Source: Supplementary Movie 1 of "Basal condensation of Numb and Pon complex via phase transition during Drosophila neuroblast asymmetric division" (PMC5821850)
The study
Numb, a cell fate determinant, and its partner Pon gather on one side of the cortex of dividing Drosophila neural stem cells. The authors study how the two proteins bind each other and how they behave together, using purified proteins, cultured cells and fly larval brains.

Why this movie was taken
It is a test-tube experiment with no cells. Two purified fragments made in E. coli, the Numb PTB domain (300 µM) and Pon A1B3 (residues 1–228, carrying the repeated Numb-binding motifs; 100 µM), were mixed in equal volumes and imaged by light microscopy (DIC according to the methods) in a thin chamber between slide and coverslip, at room temperature. There is one greyscale panel and no fluorescent label; grey shading reflects optical differences, not protein identity. Filming began about 2 min after mixing. The printed clock runs from 00:00:00 to 00:10:00, read here as hours:minutes:seconds (10 min), though the format is not stated. No scale bar is visible.

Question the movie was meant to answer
What does the mixture of the two proteins look like under the microscope, and does its appearance change over time?

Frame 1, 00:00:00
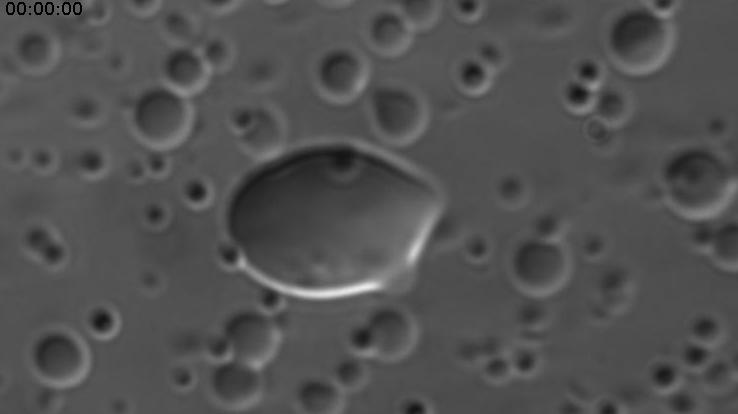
In this cell-free mixture, two purified fly protein fragments have already separated into protein-rich droplets and a surrounding dilute solution, about 2 min after mixing. In dividing neuroblasts, Numb and its partner Pon gather on one side of the cortex, so that Numb passes mainly to one daughter. Here there is no membrane, cortex or kinase, only the Numb PTB domain and Pon A1B3, at roughly 150 and 50 µM once combined. Pon's repeated motifs let one chain hold several PTB domains. If each PTB can in turn touch more than one motif, or another PTB, the complexes would link into a network that condenses, which is probably what happened before filming.

The droplets are smooth and round over a wide range of sizes, as expected when surface tension shapes a liquid, and their shaded rims show that they refract differently from the solution. Several touch or overlap, though some may lie at different depths. One much larger body is blunt and cornered, so it has not rounded up; it may be a recent merger, or a condensate spreading on and pinned to the glass. At its lower corner the bright rim is interrupted and a pale, rounded lobe continues the body outward, as a smaller condensate would if it were already joined by an open neck. A single frame cannot establish fluidity. The test is whether touching droplets fuse and relax into rounder shapes.

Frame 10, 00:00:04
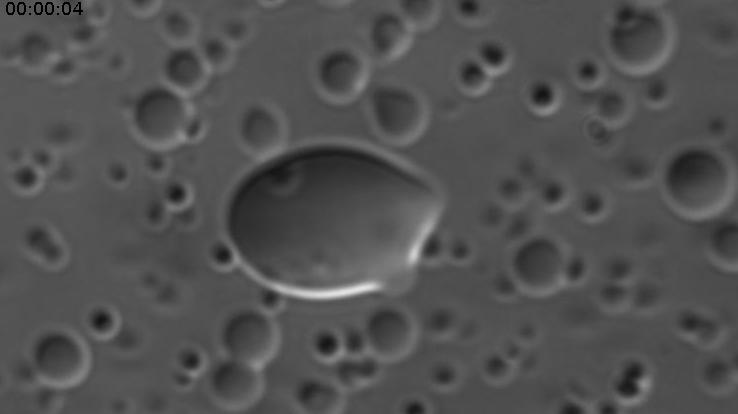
The mixture is behaving as two droplet populations: larger condensates resting on or attached to the glass, and smaller ones still suspended and carried by the solution. Over these 4 s most large droplets hold position, while many small ones travel in a shared direction at different speeds, which fits flow through a thin chamber, faster away from the glass. Protein-dense droplets would be expected to sink, so the suspended ones are probably a supply that has yet to settle.

A small droplet travels across the large cornered body toward its blunt end and stays distinct, so it is probably passing above it or riding on its surface. The dark spot inside another large droplet disappears, but passing overhead and fusion would look alike, and its host does not measurably grow. The cornered body and a nearby teardrop-shaped droplet keep their shapes, favouring pinning to the glass over a rapidly relaxing merger. No clear fusion is seen, so fluidity remains untested.

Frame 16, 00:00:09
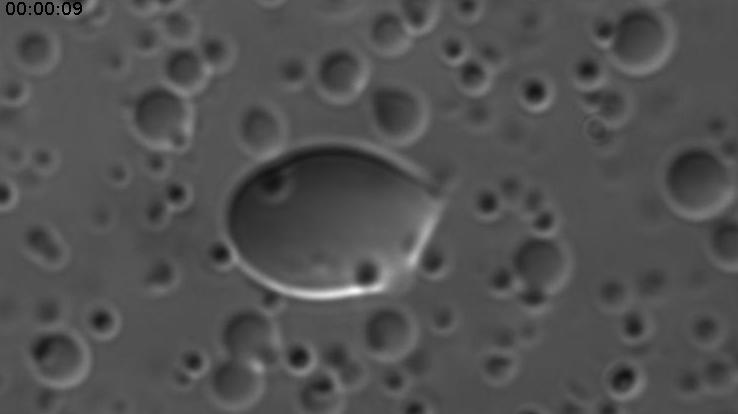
The small suspended condensates are mostly passing over or under the larger ones rather than joining them. One is carried across the large round droplet beyond the cornered end of the big body and comes out intact on the far side. Other small droplets make similar crossings in the upper and lower parts of the field, and their hosts return to their former outlines. This weakens fusion as the explanation for the dark spot that vanished earlier: overlap at different depths is enough.

The droplet over the big body behaves differently. It slows and stops near the rounded end while its neighbours keep drifting, so it may have settled onto the condensate's surface. It remains distinct, perhaps because a thin layer of dilute solution still separates the two. Another small droplet has now crossed the cornered margin, also without merging.

The cornered and teardrop bodies keep their shapes, still consistent with pinning to glass. No clear fusion has occurred, so liquid-like behaviour remains untested.

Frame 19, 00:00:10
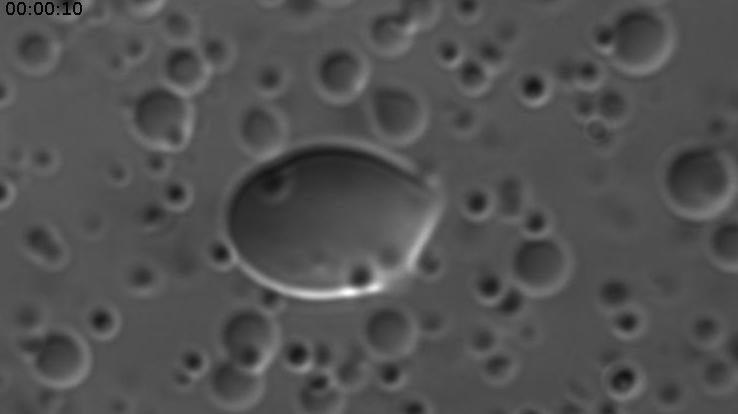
The suspended droplets are still being carried past the attached condensates without clearly joining them. A small droplet over a large round one at lower left slips out past its edge intact, and another leaves the lower rim of the round droplet beyond the big body's cornered end. Both hosts stay round and about the same size, which again favours overlap at different depths.

The cornered margin of the big body is the place to watch. Its upper corner looks slightly blunter and carries a small pale bump where a faint droplet lay a second ago. That droplet may have begun to merge there, or the pinned edge may have shifted, but a droplet crossing the edge would look much the same. The small droplets over the opposite corner remain distinct and creep inward.

The droplet that stopped near the rounded end stays put and unmerged, which supports settling but shows that resting on a condensate does not bring immediate fusion.

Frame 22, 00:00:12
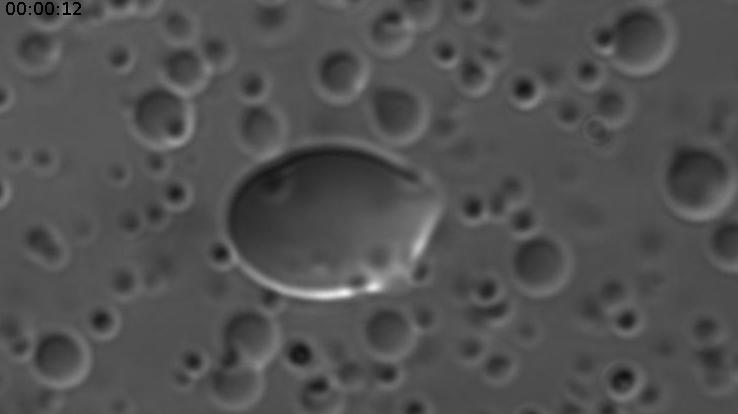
The large condensate's margin is now the best place to look for fusion, but it gives a candidate rather than proof. A small droplet just inside its lower edge shifts onto the rim and becomes flatter and paler, leaving a break in the bright margin. It may be coalescing, its protein network mixing with the larger one, or it may be drifting out across the edge at another depth. If it merged it should not reappear and the rim should close smoothly; if it was only crossing, it should emerge intact.

The pale bump at the upper corner has gone without clearly changing the body's outline, so it was more likely a passing droplet than a merger. Below the big body, two small neighbouring droplets now look like one larger, darker spot, which could be fusion or overlap as the flow carries one over the other.

The droplet near the rounded end stays in place but looks fainter, perhaps starting to merge or shifting in focus. Most of the larger droplets keep their positions and shapes, still consistent with attachment to the glass.

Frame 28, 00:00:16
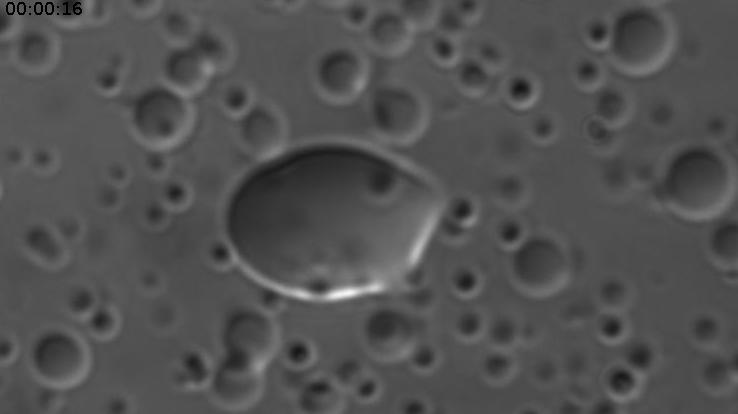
The best fusion candidate now is the droplet parked near the rounded end of the big condensate. It fades where it sits and is gone by 00:00:16, with no sign of drifting out over the margin. If the thin layer of dilute solution beneath it drained away, the two PTB–Pon networks could have joined, and so small a volume would not visibly swell the host. Sinking or rising out of focus would look similar, so this remains probable at best.

The lower-rim candidate fails: that droplet slides along the rim with the flow, still dark and distinct. The darker spot below the big body also separates briefly into two, so it was overlap rather than fusion. Another droplet emerges intact from the upper corner's edge and moves inward over the body.

The cornered outline holds, and two large overlapping round condensates at lower left stay separate, so pinning and different depths remain the simplest explanations.

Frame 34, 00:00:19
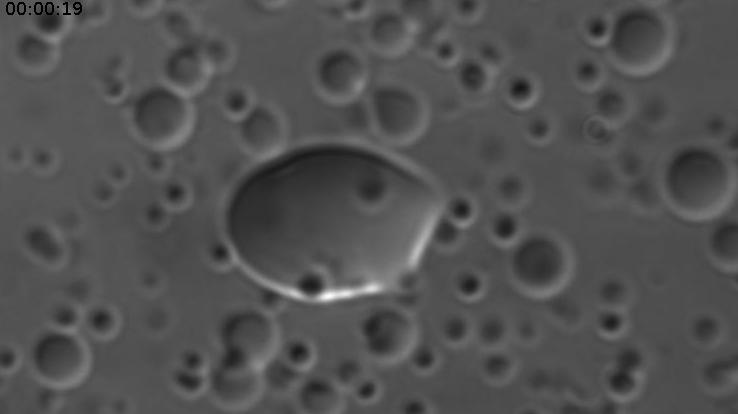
Suspended PTB–Pon droplets keep streaming past the attached condensates, and nearly all the changes in these 3 s are crossings at another depth. The droplet on the big body's lower rim settles its own case: it grows darker and sharper as it moves along the rim and slightly inward, so it has kept its boundary and probably shifted in focus. The droplet that entered near the upper corner also drifts inward intact. In the round condensate just below, two dark lobes now show at one side, probably small droplets passing over or under, since the host stays round and about the same size.

A second small droplet near the cornered end of the lower rim becomes clearer, then can no longer be picked out a second later. It may have fused, but drift or defocus is equally plausible.

The droplet that faded near the rounded end has not reappeared, mildly supporting fusion. The unchanged cornered outline still fits pinning to glass; fluidity remains unproven.

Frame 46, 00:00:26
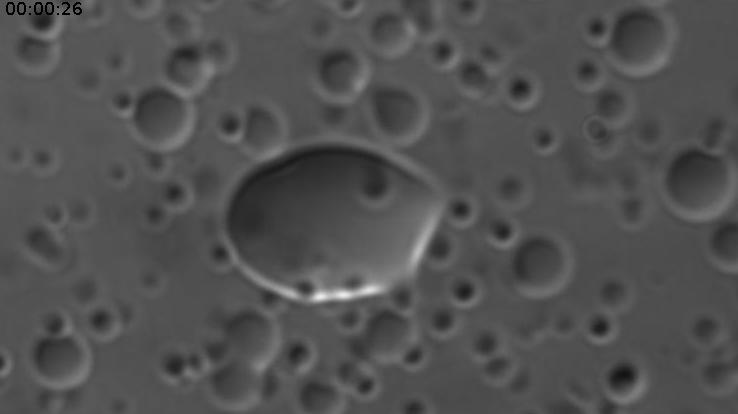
The flow that carries the suspended PTB–Pon droplets is dying away: the shared drift toward the big body's rounded end weakens steadily and is almost nil by 00:00:26. Attached and suspended condensates are now easier to tell apart, because the attached ones were never moving.

At lower right, two small droplets become stacked, pass through an elongated outline, and by 00:00:26 look like one rounder droplet. That is the shape sequence expected of fusion. However, one partner has stayed in place throughout, while the other was carried over it and slowed together with the rest of the flow, and two dark cores can still be made out at 00:00:25. Overlap at different depths is therefore the likelier reading; a true merger must stay single.

On the big body's lower rim, the dark droplet is abruptly replaced by a smaller, paler spot, which then sharpens and stays put. Part of the material may have merged, or the droplet shifted in depth. A second rim droplet reappears, so its earlier disappearance was not fusion. The two lobes in the round condensate below also clear, leaving the host round and similar in size, supporting overlap. The cornered outline holds.

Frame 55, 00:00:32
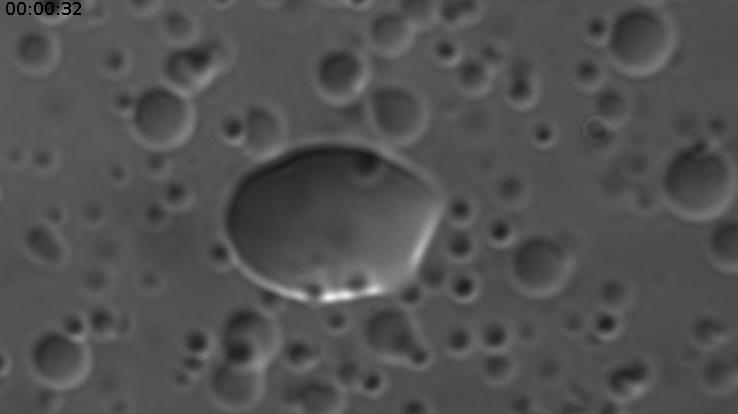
The flow through the chamber has turned round. Suspended PTB–Pon droplets, which had been drifting toward the big body's rounded end, came almost to rest at 00:00:24–00:00:27 and from about 00:00:29 move the opposite way, toward its cornered end. No marker reports the cause; settling of pressure in a freshly sealed, thin chamber is one possibility.

The reversal sorts fusion from overlap. The lower-right droplet that looked single stays rounded until about 00:00:30, then shows two dark lobes and a pale streak by 00:00:32, as its mobile partner begins to be carried off. A finished liquid merger should not split again, so this was probably stacking at different depths.

The round condensate just below the big body shows how misleading such overlap can be. A small droplet enters from one side, darkens the host as it crosses, and reaches the far edge beside another small droplet, briefly making the host look teardrop-shaped. A dark lobe also comes and goes in the round condensate beyond the cornered end, with no lasting growth.

On the big body, the upper droplet creeps toward the margin intact, and both lower-rim droplets persist with varying contrast. The protein network may be fluid, but these crossings do not show it.

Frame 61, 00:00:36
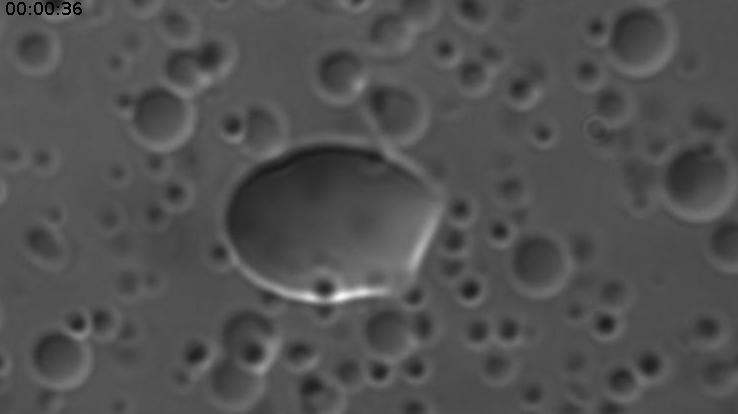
Suspended PTB–Pon droplets are still being carried past one another, now toward the cornered end, and the lower-right pair settles its case: by 00:00:33 it has separated into two round droplets. The attached one sits where it always did, while its partner moves farther away by 00:00:36. Likewise, the small droplet crossing the round condensate below the big body slips out of its far side, and the teardrop outline disappears, leaving the host round and similar in size.

At the big body's upper margin, the creeping droplet fades over about 2 s to a faint arc without emerging outside. It may be draining into the condensate, but sinking out of focus would look the same. The lower rim urges caution, since one droplet there dims to a gap in the margin and a sharp dark droplet then appears at the same place, either the same one refocused or a new arrival. Its neighbour drifts toward the cornered end and fades.

The cornered outline holds over these few seconds; none of these crossings shows fluidity.

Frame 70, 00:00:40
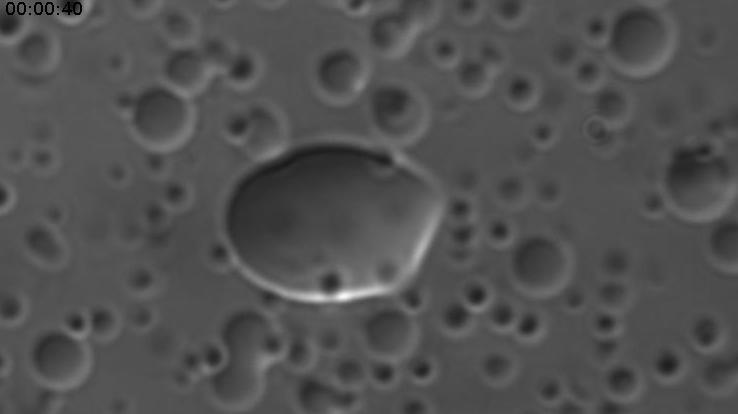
The most interesting change is in the two large condensates at lower left, which now look like one peanut-shaped body. As the small droplet over their junction moves aside by 00:00:40, no clear rim separates them. They are probably joining through a neck, with the PTB–Pon networks becoming continuous before surface tension rounds the whole. Overlap at different depths could still hide the boundary, so the test is whether the neck widens.

The big body's lower corner gives a second sign of joining. The pale lobe that projected there at the start never drifted away. The outline has filled in around it, so the bright rim now runs almost unbroken round a smoother corner, as if a small attached condensate had been drawn in. Droplets crossing in front hid part of this change.

The body's small passing droplets, by contrast, are not absorbed quickly. The dark one at the lower rim shifts slightly inward with its boundary intact, and its faded neighbour reappears just inside the lower corner. The arc at the upper margin also persists, briefly strengthening at 00:00:37, so that droplet was probably not draining in.

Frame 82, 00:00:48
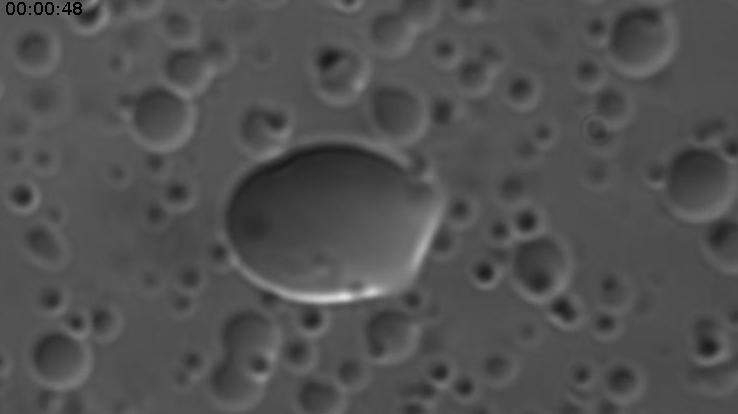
Two populations now behave quite differently. Suspended PTB–Pon droplets still cross the attached condensates with their boundaries intact. The droplet just inside the big body's lower corner moves onto the slanted margin by 00:00:43 and lies outside it by 00:00:48. At the upper margin, the lingering dark spot and pale arc strengthen again at 00:00:45, then give way to a small droplet straddling the edge nearer the cornered end. If it is the same droplet, it was not draining in. A lobe in the round condensate above that margin also slips out, leaving its host round.

The attached peanut-shaped pair, meanwhile, keeps one continuous interior, with no rim between the lobes whenever a passing droplet leaves the junction clear. That favours an open neck over stacking. Droplets near the junction make it hard to tell whether the waist has widened yet.

The dark lower-rim droplet fades to a faint trace farther inside, which could be merger or defocus. The large outline returns almost unchanged after each crossing.

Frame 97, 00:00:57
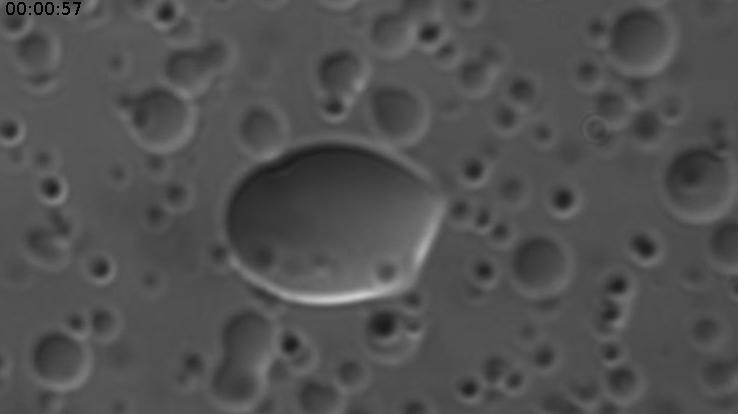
The peanut-shaped pair is now behaving like a slow merger: its waist begins to fill, from about 85% to nearly 90% of the lower lobe's apparent width since 00:00:48, while its length does not change. Two droplets merely stacked would keep their waist. Surface tension probably draws PTB–Pon material into the neck first, where the outline curves inward most sharply.

Suspended droplets keep touring the attached condensates without joining them, so apparent contact alone does not make these droplets coalesce. The clearest case is one droplet that leaves the round condensate near the big body's rounded end and reaches the next one along, intact. Beyond the cornered end, a droplet sits at a round condensate's rim until about 00:00:52, then separates cleanly by 00:00:55, while a lobe slips out of the same host. The droplet straddling the big body's upper margin also moves out past the corner intact, so it had not begun merging.

A faint spot drifts across the big body from its rounded end toward the upper corner in about 7 s, probably a droplet out of focus above it. Another remains distinct inside the lower corner.

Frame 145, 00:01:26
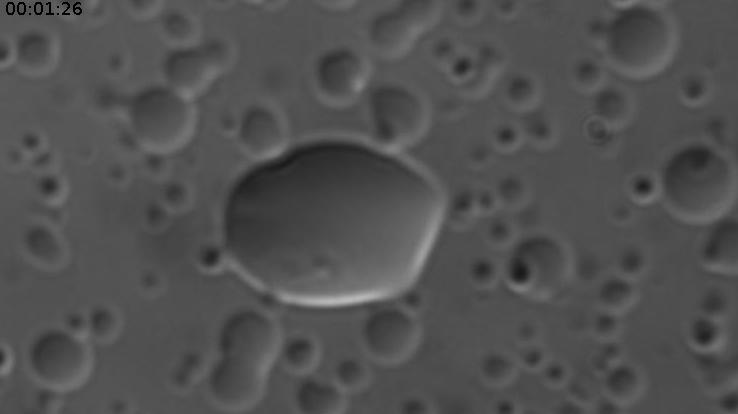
The peanut-shaped pair is fusing: its waist has filled until it is almost as broad as the lower lobe, while its length has stayed the same. Neck filling without shortening is what a viscous droplet pair held on glass would do.

The big body is not strictly pinned. It covers about an eighth more area than at the start, and a round condensate beyond its cornered end, with no visible merger, has widened by about 8% while its shading weakened. Both are probably flattening and spreading on the glass.

Bulk flow still carries suspended droplets across the attached ones, and most encounters end without fusion. One droplet crosses the big body from inside its rounded end to the cornered tip in about 24 s, keeping its boundary. It took longer than the faint spot's 7 s crossing, as expected if it drifts in slower fluid nearer a surface. Another leaves the round condensate below the body, passes a stationary droplet at 00:01:16–00:01:21 and reaches the next round condensate.

One fusion candidate lies beyond that last condensate: a dark droplet overlaps a fainter one until about 00:01:07, the pair looks elongated at 00:01:12, and a rounder single droplet remains through 00:01:26.

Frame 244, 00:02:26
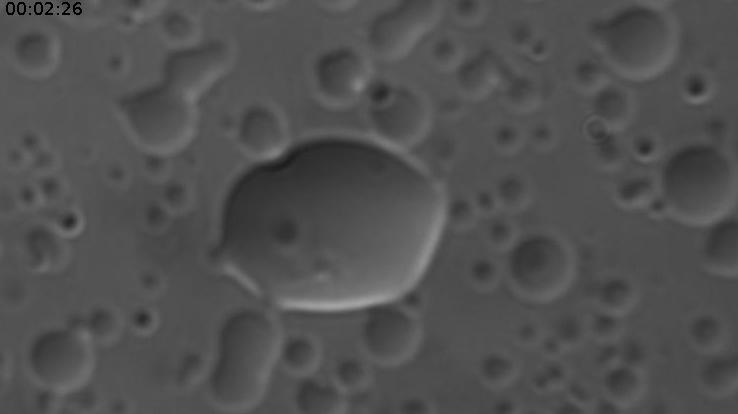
Attached PTB–Pon condensates are now fusing at many contacts, and these changes last. The droplet beside the big body's slanted lower margin is still separate at 00:01:36, loses its boundary by about 00:01:45, and leaves a drawn-out point that remains at 00:02:26. Two round condensates become teardrop-shaped in the same way, one by about 00:01:45 and the other by about 00:02:06, each pointing to where a small neighbour had sat. At upper left, the rim between a large condensate and its paired neighbour dissolves from about 00:01:36, and the neck has nearly doubled in width by 00:02:26. The peanut-shaped pair and a second pair at the upper edge have smoothed further with little change in length.

Surface tension probably fills each neck as PTB–Pon bonds rearrange. It also acts on single bodies: the teardrop-shaped neighbour above the big body has become almost round.

Spreading adds to this. The big body now covers about a fifth more area than at the start, and the round condensate that has merged with nothing visible is about 11% wider and paler. Both are probably flattening on the glass, which would press neighbours into contact. Suspended droplets still cross without clear fusion.

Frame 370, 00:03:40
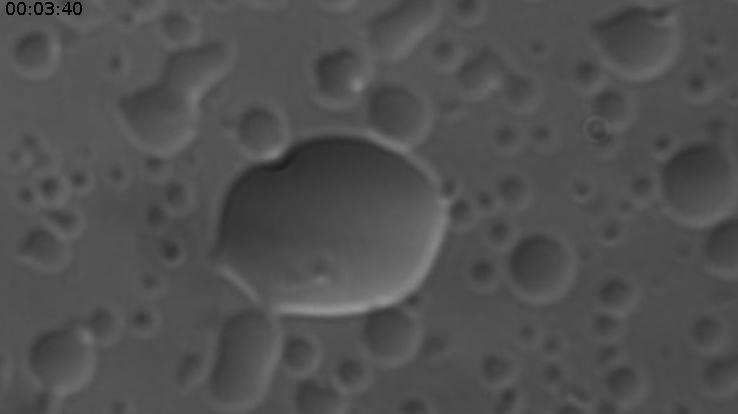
The attached PTB–Pon condensates are relaxing and spreading together. The peanut-shaped pair has filled its waist further and is close to a smooth capsule, with little change in length. The upper-left pair is doing the same, a step behind: its neck is about a fifth wider than at 00:02:26, though a waist remains. Two stacked droplets would not gradually lose their waist. Surface tension is probably filling the necks, and a viscous network would make the response slow.

The big body looks rounder, its cornered end curving more gently and its lower edge bowed outward, and it now covers nearly 30% more area than at the start. Its drawn-out point and upper notch remain. So its edges can advance over the glass while some stretches lag, rather than being held everywhere.

Contact still does not ensure fusion, since round neighbours against the big body's upper margin remain separate. The dark spot over the body gives way to spots nearer the cornered end by 00:02:50, then clears, again fitting transit. Suspended droplets have become scarce, with moving ones roughly sevenfold fewer than in the first half-minute, because the supply has settled, fused or left the focal plane.

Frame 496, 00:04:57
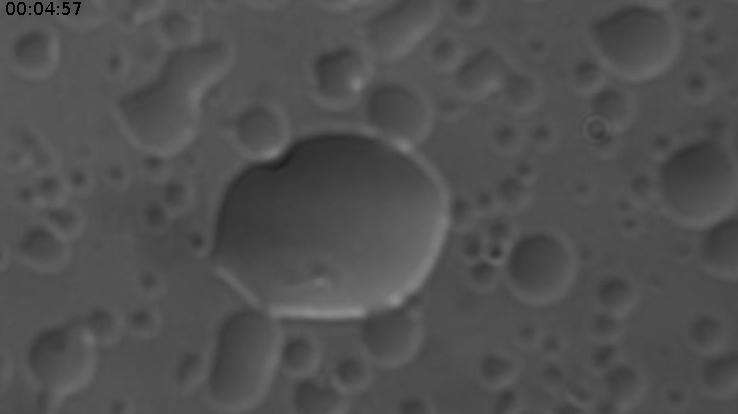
The attached PTB–Pon condensates keep flattening outward while their necks fill. The upper-left pair's waist widens a little more: one side slopes almost straight while the other keeps a notch. The capsule-shaped body below the big one is smoother but hardly shorter. Slow filling without shortening fits a viscous network resting on the glass.

The big body now covers over a third more area than at the start, with its rounded side bowed outward, and its upper notch persists. Where it meets two larger round neighbours, above and below, its bright rim breaks, and the lower break lasts from about 00:04:07 to 00:04:57. Its advancing edge has probably pressed against these neighbours, so the contacts may be starting to open into necks, or the body may be spreading over its neighbours, which stay round. A widening neck would decide for fusion.

Two faint spots over the body at 00:04:44 are gone by 00:04:57 without visible scars, consistent with passing droplets. Some suspended material therefore remains, though far less than in the first minute.

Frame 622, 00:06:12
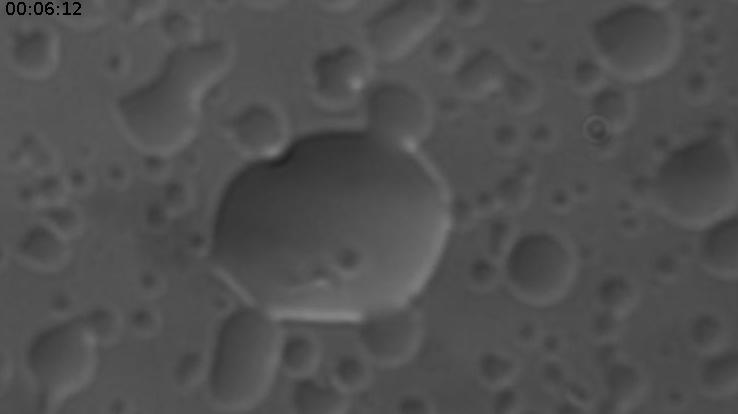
The big PTB–Pon condensate is now probably fusing with two round neighbours, because both contacts widen progressively as a neck should. At the upper one, the intervening margin fades until the body's shading runs into the neighbour by 00:06:12, ending in a sharp step on one side. At the lower one, the bright junction weakens from about 00:05:48 and the gap approaches the neighbour's width. Spreading over a neighbour is less likely but not excluded. Both neighbours remain bulged, so the networks seem to join faster than the combined shape relaxes, as viscosity and contact with the glass would allow. A third contact, with the capsule-shaped body, also begins to gap between two stretches of rim. The neighbour at the upper notch stays separate.

A droplet reaches the slanted margin at 00:05:48 and moves well inside by 00:06:12 intact, so suspended droplets still pass without fusing. The small mark near the body's lower edge is no scar of the recent spots, since it has been there since the first minute. It has shifted slowly toward the lower margin as that margin advanced, so it may be a flaw or inclusion carried by the spreading material.

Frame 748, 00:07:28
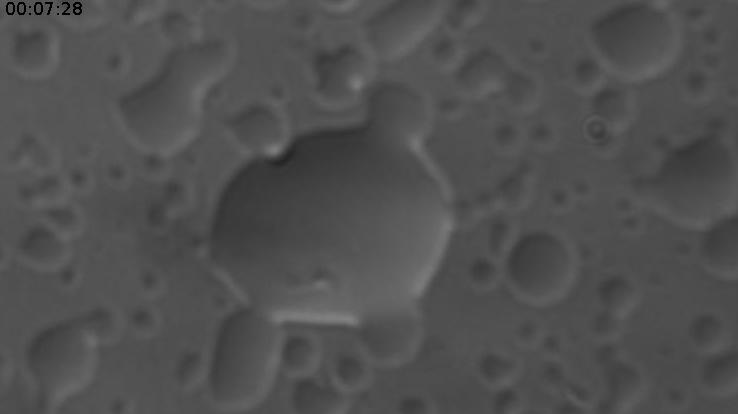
The big PTB–Pon condensate is becoming continuous with its neighbours, which strengthens fusion over spreading on top of them. At the lower contact, the last of the curved margin disappears and the gap now spans nearly the neighbour's full width. The upper neighbour's shading also runs smoothly into the body. The capsule-shaped body is joining too: the rim between it and the big body has parted, leaving a clear opening through which the shading is continuous. All still bulge, so bonds between the networks seem to rearrange across the contact sooner than surface tension can pull the whole shape round. The notch neighbour remains bounded, but its rim is thinning on one side of the contact.

At the far side of the field, a large round condensate has opened to a small neighbour and keeps a tapered point through 00:07:28, another lasting sign of coalescence.

A small droplet inside the big body moves toward the lower contact by 00:06:25. Probably the same one reaches the outer margin at 00:06:38–00:06:50, then vanishes by 00:07:02. The rim recovers smoothly, so merger and departure in depth are indistinguishable.

